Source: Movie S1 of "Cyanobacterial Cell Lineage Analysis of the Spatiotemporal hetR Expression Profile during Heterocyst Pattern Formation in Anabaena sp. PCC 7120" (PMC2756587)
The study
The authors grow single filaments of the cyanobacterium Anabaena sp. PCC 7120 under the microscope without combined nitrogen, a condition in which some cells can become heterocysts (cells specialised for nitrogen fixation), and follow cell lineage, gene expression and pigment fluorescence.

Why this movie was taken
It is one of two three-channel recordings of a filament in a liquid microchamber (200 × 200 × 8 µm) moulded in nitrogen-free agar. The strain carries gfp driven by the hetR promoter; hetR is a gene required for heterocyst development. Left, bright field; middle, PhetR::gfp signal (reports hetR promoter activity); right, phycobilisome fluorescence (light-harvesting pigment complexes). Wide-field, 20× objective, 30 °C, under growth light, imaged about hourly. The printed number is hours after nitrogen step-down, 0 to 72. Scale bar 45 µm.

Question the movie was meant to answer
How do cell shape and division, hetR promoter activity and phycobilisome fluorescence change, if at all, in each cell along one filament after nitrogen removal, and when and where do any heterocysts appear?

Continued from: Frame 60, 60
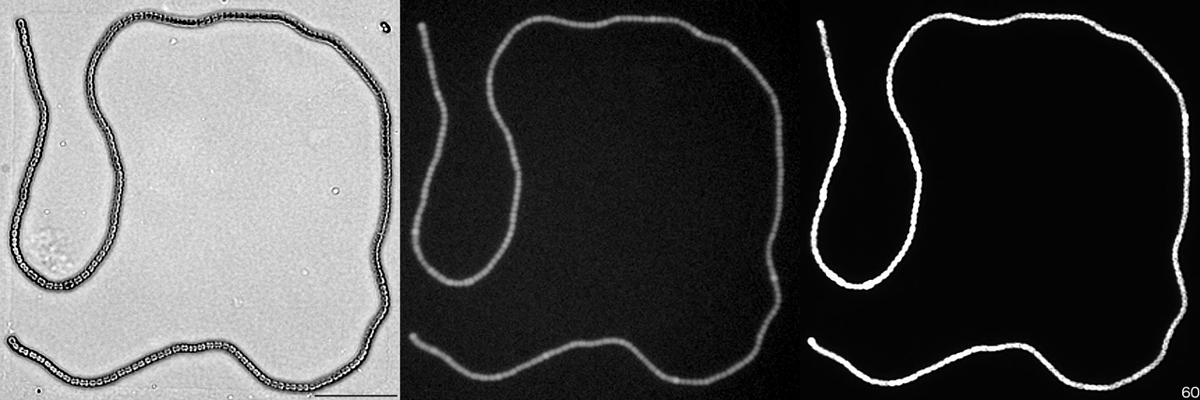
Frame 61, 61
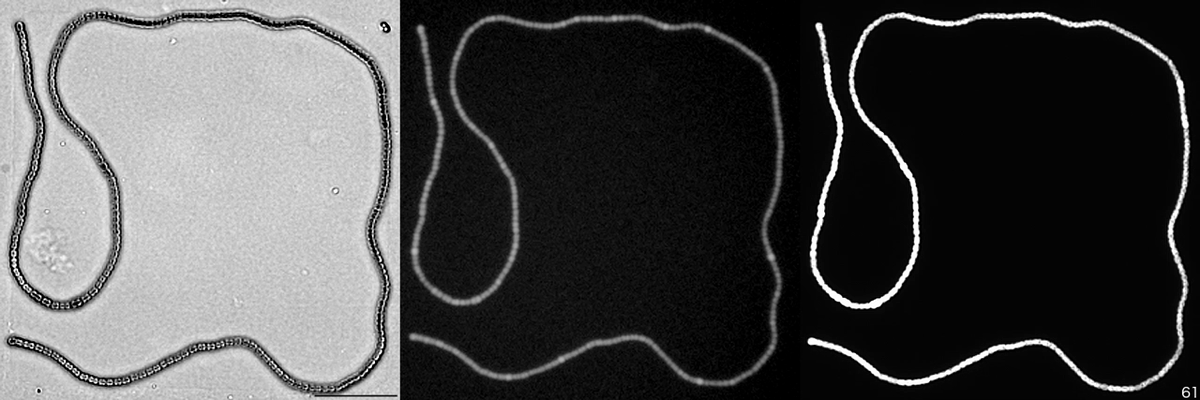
The filament's pattern of hetR-bright cells becomes plain. The earlier points on the near wall, the wave and the side wall brighten to about 1.45 to 1.7 times their surroundings, and new ones appear on the far wall and free arm. Neighbouring candidates lie from about 25 to 150 µm apart along the chain, so seven to some forty cells. That suits HetR self-activation in isolated cells, with inhibitors restraining those between; the widest gaps may still hold cells below detection.

Two of the brightest, one on the near wall and one on the side wall, now carry slightly weaker phycobilisome fluorescence than the cells beside them. This comes about two hours after their reporter rose, and probably marks the start of antenna breakdown. The others keep strong fluorescence and none has an obvious heterocyst shape, so they are at most early candidates.

Growth continues meanwhile: stretches between recognisable bulging cells in the loop lengthen by roughly 5 to 9%, and the hairpin neck narrows from about 30 to 12 µm.

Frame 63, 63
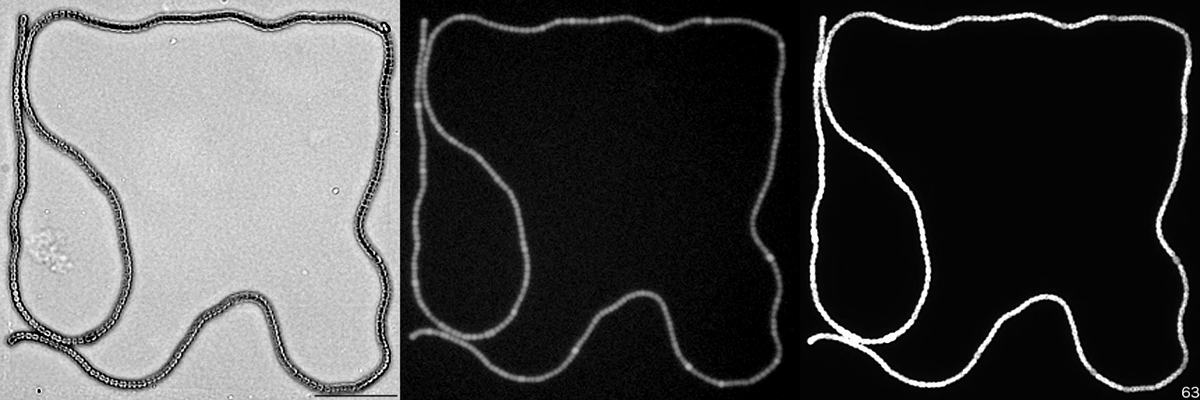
Individual cells are now holding on to their raised hetR promoter activity while others join them. The points seen at hour 61 recur each hour on the same parts of the moving chain, as expected of cells rather than focus flicker, and about ten now stand well above the chain. Two on the far wall are only about 27 µm apart, probably seven or so cells.

Several hetR-bright cells on the far, side and near walls are now distinct single-cell dips in phycobilisome fluorescence, at roughly 60 to 75% of their neighbours, probably early antenna breakdown inside those cells. Dips elsewhere would be hard to see in the saturated loop. A few of them, including the side-wall cell and one on the buckled wave, also begin to look rounder and more refractile than the cells beside them. None is dark, so I would not call any of them mature.

Growth continues: a loop stretch between bulging cells lengthens about 15% in two hours, and the side-wall stretch keeps pace. The hairpin neck closes until its arms touch, the loop base meets the opposite end, and the nearby wave roughly doubles in height.

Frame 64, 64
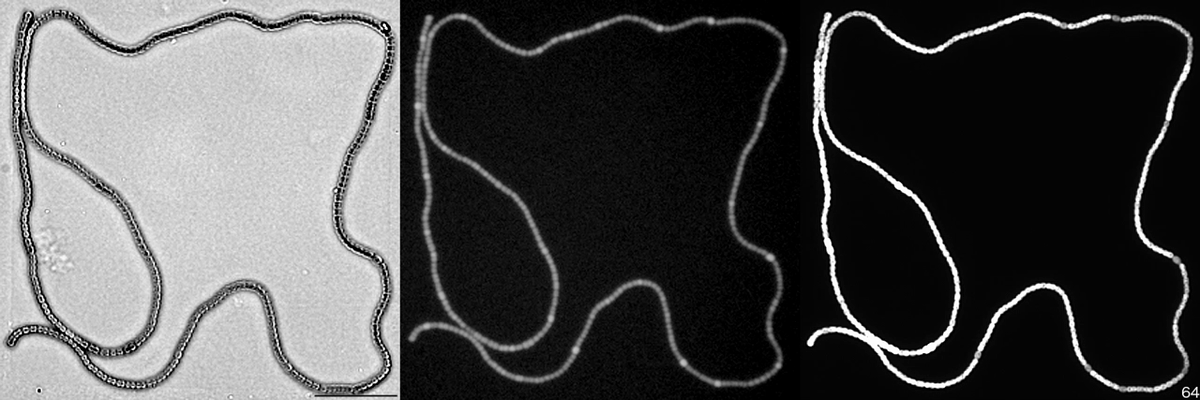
The filament is maintaining and adding to its early pattern while the rest of the chain keeps growing; about seventeen cells are now hetR-bright. The cells on the far wall, side wall and buckled wave are recognisable again. The cell on the shoulder of the side-wall buckle shows this best: it stays a single spot as the chain bends around it, and in bright field it is an oval, refractile cell broader than its neighbours. The wave's loop-side flank carries another such cell. Persistence with enlargement fits HetR self-activation followed by commitment, in cells whose neighbours stay inhibited.

The shoulder cell and several far-wall ones remain local dips in phycobilisome fluorescence, which strengthens my hour-63 suggestion of early antenna breakdown. The dips are still partial, so I would call these probable proheterocysts; in other work some cells with reduced phycocyanin recover instead of completing the change [PMC10915651].

Vegetative growth has slowed little, if at all: stretches in the loop and on the side wall lengthen about 6% in the hour, against 7 to 8% before. The loop widens, the side-wall buckle moves about 13 µm inward, and the chain near the free-arm corner sags further. Any nitrogen shortage sensed by the candidates has not yet halted elongation.

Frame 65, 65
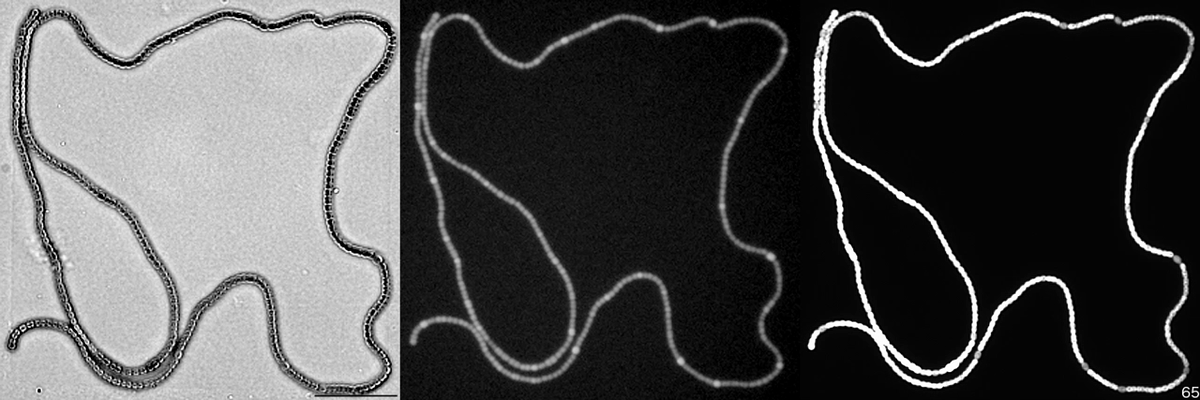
The filament's probable proheterocysts become easier to tell from vegetative cells by shape as well as signal. The cells on the shoulder, far wall, near wall and wave keep their hetR-bright points and sit at roughly half to two-thirds of their neighbours' phycobilisome fluorescence. A further one stands out on the loop-side flank of the wave: a single rounded cell, broader than those beside it, with somewhat weaker phycobilisomes between strong neighbours. These sharp, one-cell boundaries favour antenna breakdown inside the cells over a regional focus effect. About twenty-five cells are now hetR-bright.

A possible new candidate appears on the loop's inner arm: by hour 65 its hetR reporter is locally brighter, with a faint phycobilisome dip that was barely suggested an hour earlier. It lies about 10 µm from the flank cell across the gap but far from it along the chain. Inhibitors are thought to pass from cell to cell through septal junctions [PMC6463045], so these two probably do not restrain each other.

Neighbouring vegetative cells keep growing, but perhaps unequally: a loop stretch between bulging cells lengthens about 7 to 8%, while the side-wall stretch manages about 5%. The expanding loop now presses alongside the chain near the opposite tip.

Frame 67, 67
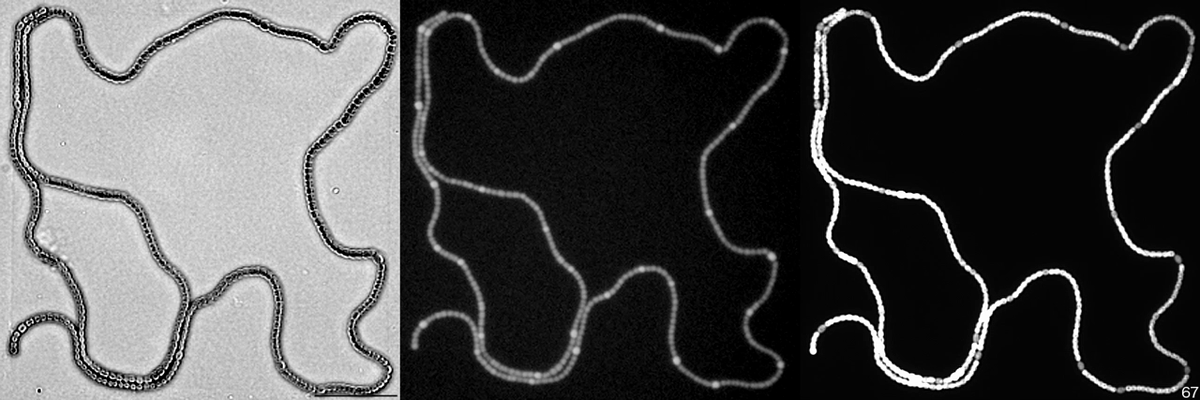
The filament is extending its pattern into the loop, where antenna breakdown was hard to see before. The inner-arm cell I called possible at hour 65 keeps its hetR-bright point and becomes a clear phycobilisome dip. It ends up almost side by side with the flank cell, and both stay dim, as expected if inhibitors travel along the chain rather than across the gap. A cell a few places behind the hooked tip dims steadily and swells into a broad oval. More single-cell dips appear on both loop arms, mostly at hetR-bright points; over thirty cells are now hetR-bright. None is dark.

Vegetative growth is slowing: stretches in the loop and on the side and far walls lengthen only about 10% in two hours, against 7 to 8% per hour at hours 61 to 63. Their phycobilisome fluorescence on the side and far walls also begins to fall. Both fit nitrogen shortage finally reaching the whole chain.

At the corner near the far wall, the chain rebuckles into a taller arch, hinged sharply at a dim, hetR-bright cell. Across the side and far walls, hetR-bright cells now sit on sharper bends than the chain does on average. Narrower heterocyst junctions, known from other work [PMC9503725], may bend more easily, though these cells could still be at an early stage of forming them.

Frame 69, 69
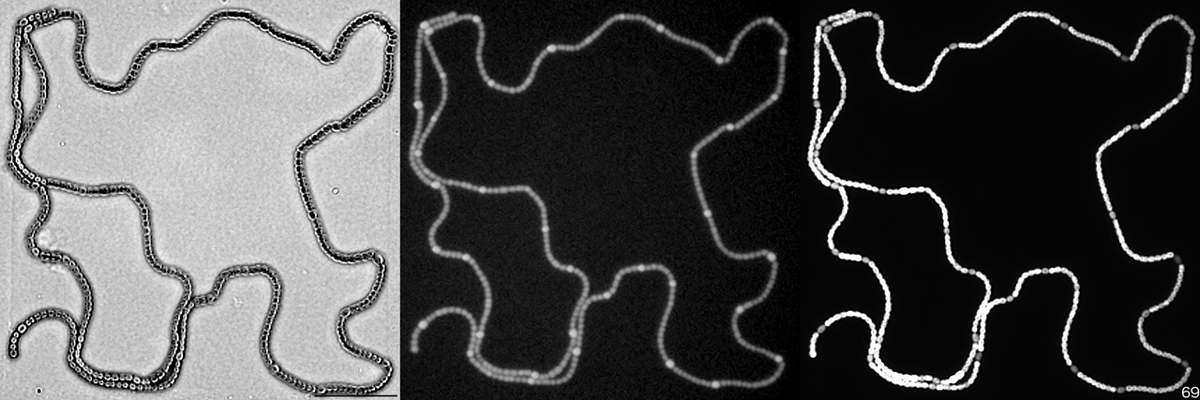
The filament is moving further from marking cells with hetR to breaking down their antennae. The middle stretch of the loop's inner arm shows the order best: one cell was already hetR-bright at hour 67 while its phycobilisome signal was still strong, and it becomes a distinct dim cell by hour 69. The most advanced candidate, at the shoulder of the side-wall buckle, halves its signal in these two hours to under a third of its neighbours', and it is a broad, oval, refractile cell. It is probably an immature heterocyst, although its envelope layers and nitrogen fixation are not reported here.

The vegetative cells are being affected too. Their phycobilisome fluorescence on the side and far walls falls by about a tenth while their hetR reporter holds steady, so milder antenna loss is more likely than focus or lamp changes. Stretches between candidates lengthen by only about 7 to 8% in two hours, roughly half the rate of hours 61 to 63. One wall-hugging strand peels away into a bow.

Smooth curves sharpen into corners or kinks at several dim, hetR-bright cells, including one on the side-wall arm that was nearly straight there at hour 67. On average the chain bends almost twice as much at these cells as elsewhere. That supports my hinge suggestion, and narrowing or weakening junctions could explain it.

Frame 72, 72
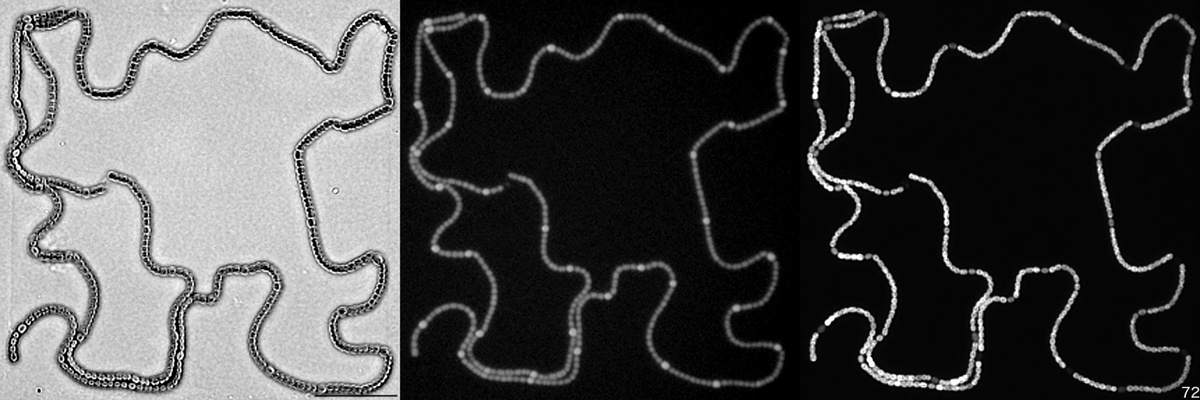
The filament's most advanced candidates finish dismantling their antennae while vegetative growth slows further. Stretches between hetR-bright cells lengthen only about 10% in three hours, under half the earlier rate, as if nitrogen-limited. Vegetative phycobilisome fluorescence keeps falling and grows patchier; the reporter dims too in the last hour, so part of that final drop may be illumination.

At least half a dozen cells, on the side-wall shoulder, the far wall, the near wall, a side-wall corner and the wave's loop-side flank, fall to a sixth or less of their neighbours' phycobilisome signal while keeping hetR-bright points. The shoulder cell has stayed single since hour 61 while the stretch toward the far wall grew by two-thirds, so it has apparently stopped dividing. These broad, oval cells are probably immature heterocysts; nitrogen fixation remains unseen. About forty cells are now hetR-bright, typically 20 to 55 µm apart on the side and far walls, or roughly every eleven cells.

Between hours 71 and 72 the filament breaks in the loop, several cells from a hetR-bright cell. A bulging cell with strong phycobilisome fluorescence occupied that spot until hour 71; only a faint remnant remains, so it probably lysed. Why is unclear: bending strain or a pre-existing defect could contribute. The break was not at a heterocyst hinge, and it cuts cell-to-cell exchange of inhibitors and nutrients there.

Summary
Anabaena divides labour along one chain: vegetative cells photosynthesise and grow, while a few, when nitrogen-starved, become nitrogen-fixing heterocysts. In other work, HetR promotes its own expression, and inhibitors passing from cell to cell space the winners.

Here the filament grew long before it patterned. It lengthened slowly from about 65 to 90 µm by hour 18, accelerated to about 320 µm by hour 45, and by hours 57–61 doubled every 9–10 hours. Hitting the chamber walls, it buckled without clearly slowing. The hetR reporter first rose slowly and evenly, about 2.5-fold along the whole chain by hour 60, though thicker cells and focus may contribute. From hours 58–59 single spaced cells rose above that level, reaching about forty by hour 72. The first of these began to lose phycobilisomes around hour 61, swelled into ovals by about hours 63–67, and at least six were nearly dark at 72. Vegetative cells meanwhile slowed from about hour 64 and dimmed, as if finally nitrogen-limited. Between hours 71 and 72 the chain broke where a vegetative cell apparently lysed.

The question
The movie answers much of it. The order is clear: an even, slowly rising reporter, spaced hetR-bright cells (hint at 58, clear at 59), then single-cell phycobilisome loss about two hours later, with enlargement, essentially complete in some cells at 72. One loop cell was hetR-bright at hour 67 and clearly dim only by 69. Candidates lie along the whole chain; on the side and far walls they are about 40 µm, or eleven cells, apart.

Divisions show as new septa within beads, and some beads can be followed from one cell to four between about hours 29 and 45. Full lineages through the later folds were not traced. The side-wall shoulder cell stayed single for eleven hours while the adjoining stretch grew by two-thirds, consistent with arrest. Nitrogen fixation and envelope layers are not reported, and GFP lag blurs promoter timing.

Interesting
First, patterning came almost 60 hours after step-down, against about a day in ordinary cultures [PMC8682488], and growth accelerated beforehand. A second filament recorded the same way showed its first bright cells at a similar hour, so the delay is probably a feature of these conditions. Leftover nitrogen is the likeliest cause, with early slowness from handling or light. Measuring chamber nitrate, washing more thoroughly and adding an NtcA-dependent reporter would test this.

Second, from hour 67 the chain bends almost twice as sharply at hetR-bright cells as elsewhere on the side and far walls. Heterocyst junctions narrow in other work [PMC9503725], which could make hinges that ease bending or later fragmentation. I am confident of the association, not of the cause. Comparing curvature in mutants with altered heterocyst septa would help.

Third, two candidates almost side by side, but far apart along the chain, both kept dimming. This fits inhibition running through the filament rather than across the gap, though one pair is weak evidence. Scoring many contacts between folded filaments, with patS and hetN mutants as controls, would test it.

